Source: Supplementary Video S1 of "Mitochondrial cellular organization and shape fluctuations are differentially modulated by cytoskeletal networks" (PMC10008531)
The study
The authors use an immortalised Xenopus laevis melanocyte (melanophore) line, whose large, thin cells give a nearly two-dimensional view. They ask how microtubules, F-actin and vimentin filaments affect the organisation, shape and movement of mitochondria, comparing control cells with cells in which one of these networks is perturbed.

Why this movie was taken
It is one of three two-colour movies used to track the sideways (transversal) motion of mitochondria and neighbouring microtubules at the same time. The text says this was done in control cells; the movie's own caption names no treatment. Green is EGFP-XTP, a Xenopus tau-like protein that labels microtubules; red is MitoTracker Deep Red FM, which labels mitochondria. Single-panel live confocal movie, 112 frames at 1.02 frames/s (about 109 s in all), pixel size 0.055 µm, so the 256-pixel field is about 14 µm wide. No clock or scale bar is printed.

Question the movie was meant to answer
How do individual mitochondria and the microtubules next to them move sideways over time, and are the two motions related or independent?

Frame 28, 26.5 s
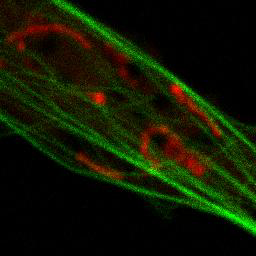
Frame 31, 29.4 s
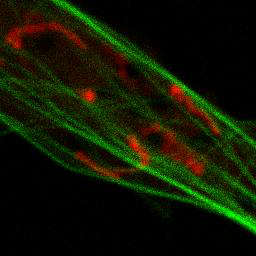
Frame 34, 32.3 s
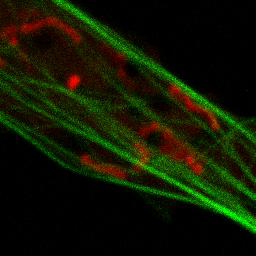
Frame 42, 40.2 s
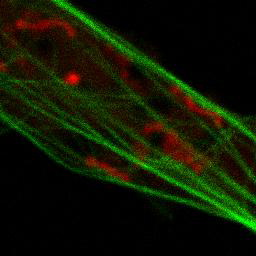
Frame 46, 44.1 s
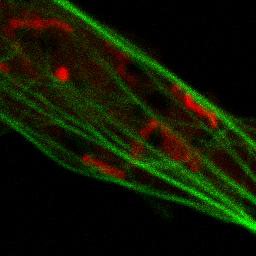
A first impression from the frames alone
Flares confined to parts of apparently continuous mitochondria suggest electrically separate segments. Seen: at about 27 s the blunt head of the upper-margin mitochondrion flares while its tail does not. The head lies beyond the junction that thinned repeatedly at 13-24 s. At 44.1 s the remaining length flares. In the cluster, the far end brightens at about 33 s, then the hook stays bright at 46-60 s while the body fades. Inference: if dye loss reports potential, these outlines contain several electrically separate units. The flares could then test whether earlier pinches were completed fissions or constricted inner membranes, which shape alone left unresolved. The earlier notes treated the upper-margin mitochondrion as one connected organelle.

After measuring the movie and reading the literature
Neighbouring mitochondrial pieces flare and fade separately
In one cell, two pairs of mitochondrial pieces that look joined brighten and then lose dye at different moments, so they act as separate units; whether each pair is one mitochondrion, and whether imaging light is the cause, was not tested.

The tests that would settle this were not possible: there is no potential probe, quench calibration, light-dose control or matrix photoactivation. What can be seen is that mitochondria in this cell lose dye one unit at a time, often after brightening briefly. Two of the first reader's three local claims hold.

In the upper-margin mitochondrion the blunt head rises 31% at 27.5 s and then loses 62% of its pre-flare signal in about eight seconds, while the tail stays bright. At 44.1 s the tail rises 45% in a single frame along about 2 um, and the head does not, with the change at a dim junction. The tail event is the stronger; the head was moving and near saturation, and the automatic detector missed it. In the interior cluster, beads at the far end rise 59% over two frames and fade while the neighbouring body is steady. The third claim fails: at 46-60 s hook and body are both flat. A third possible junction, on the hook at 29.4 s, is weak.

A global intensity or simple folding artefact is unlikely, because events are sequential and summed light rises. By peak or fixed area, six of six measured flares end below their starting brightness; by segmented integral, one of them, the lower mitochondrion, only returns to it.

Dye becoming less quenched as it leaves a depolarising mitochondrion would explain this, as described for another dye (PMC3587568). Light outside the S2 rod rises and stays up as the rod falls, but around the S1 lower mitochondrion the rise is slight, and two of two S3 losses had no flare. Cause and mechanism are therefore inference.

Electrical separation across two junctions is likely. That one organelle contains both units is not shown. A gap of about 0.2 um would look like the deeper dips, by my estimate, and position tracking is inconclusive. Two mitochondria end to end is simpler. Segment-confined flares did not recur in the two testable movies; segment-confined loss recurred once, in S3. S4 and S5 could not be tested.

Fig. S7 crosses this mitochondrion and appears to plot the tail flare unremarked. Local and whole-length light-induced depolarisation are both known (PMC6856616). What is left is a small new example, and a caution that mitochondria tracked for motion here were losing dye at the time.

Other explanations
1. One continuous mitochondrion with electrically separate inner compartments (first reader's stronger reading), about 13%. For: shared outline; head and tail-end positions correlate 0.56 in frames 12-45. Against: all-movie correlation -0.08, 3-frame steps 0.19, frames 46-112 -0.23. The junction stays dim (0.49 of the dimmer side at frame 22, 0.58 at frame 42, but shallower, 0.70-0.87, at other times, which leaves continuity open). By my estimate a real gap of about 0.2 um blurred by a 0.3 um spot would look like the deeper values. In frames 1-12 the head lies across the tail's end like a T, then swings into line, which fits one or two bodies.

2. Focus or folding, about 8%. For: thin section, moving organelles; strongest for the head and hook. Against: summed light rises, the tail's step sits at the junction while the head is unchanged.

3. Local uptake of dye released by a failing neighbour, about 6%. Not excluded for the far end; unlikely for the tail's one-frame rise.

4. Physiological reversible flash, about 5%. Against: none holds its earlier brightness, except that one integral of the lower mitochondrion merely returns to baseline.

5. Bleaching or detector artefact, about 3%. Against: bleaching cannot brighten and there is no global step.

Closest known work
Nearest opened: PMC6856616 (by passage). Laser light depolarises dye-loaded mitochondria; the classical view is whole-length collapse like a power cable, but depolarisation can stay local within one mitochondrion because cristae act independently. Same: dye loss confined to part of an outline. Different: TMRE/Rho123, inner membrane resolved, loss rather than flare. Left as new: a brief Deep Red brightening before loss, on one side of a dim junction, at 2 clear junctions in one melanophore.

PMC3587568 (opened by passage): at high TMRM, mitochondria and nearby cytosol brighten together, attributed to dye moving from quenched to unquenched places. Different: another dye, neurons, whole-cell release.

PMC3981180 (abstract only): OPA1-dependent pH flashes spread between contiguous mitochondria without matrix protein exchange. Different: here events do not spread.

PMC4244163 (abstract only): light-induced flickering of potential in TMRM-loaded myotubes.

PMC8161535 (abstract only): photodamage to mitochondria and low-damage dyes.

Five searches of open papers; older classical work is likely outside them.

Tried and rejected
Two automatic flare detectors: the first finds frames 31, 35, 46, 51 in S1 and 22 in S2 but, in S1, does not flag the head flare at frame 29, and returns many moving objects; the second is no cleaner. Their counts were not used and S4/S5 stay untested. S4's step at frame 151 (10.9 to 17.7, red only) is a display or gain change. Hook-versus-body contrast at 46-60 s failed. Co-movement of head and tail did not settle continuity. The tail straightens over frames 46-49 as it flares, but this is one event and the neighbouring microtubule moves too, so no claim is made. Swelling after the lower flare is not claimed, since the area is threshold-dependent.

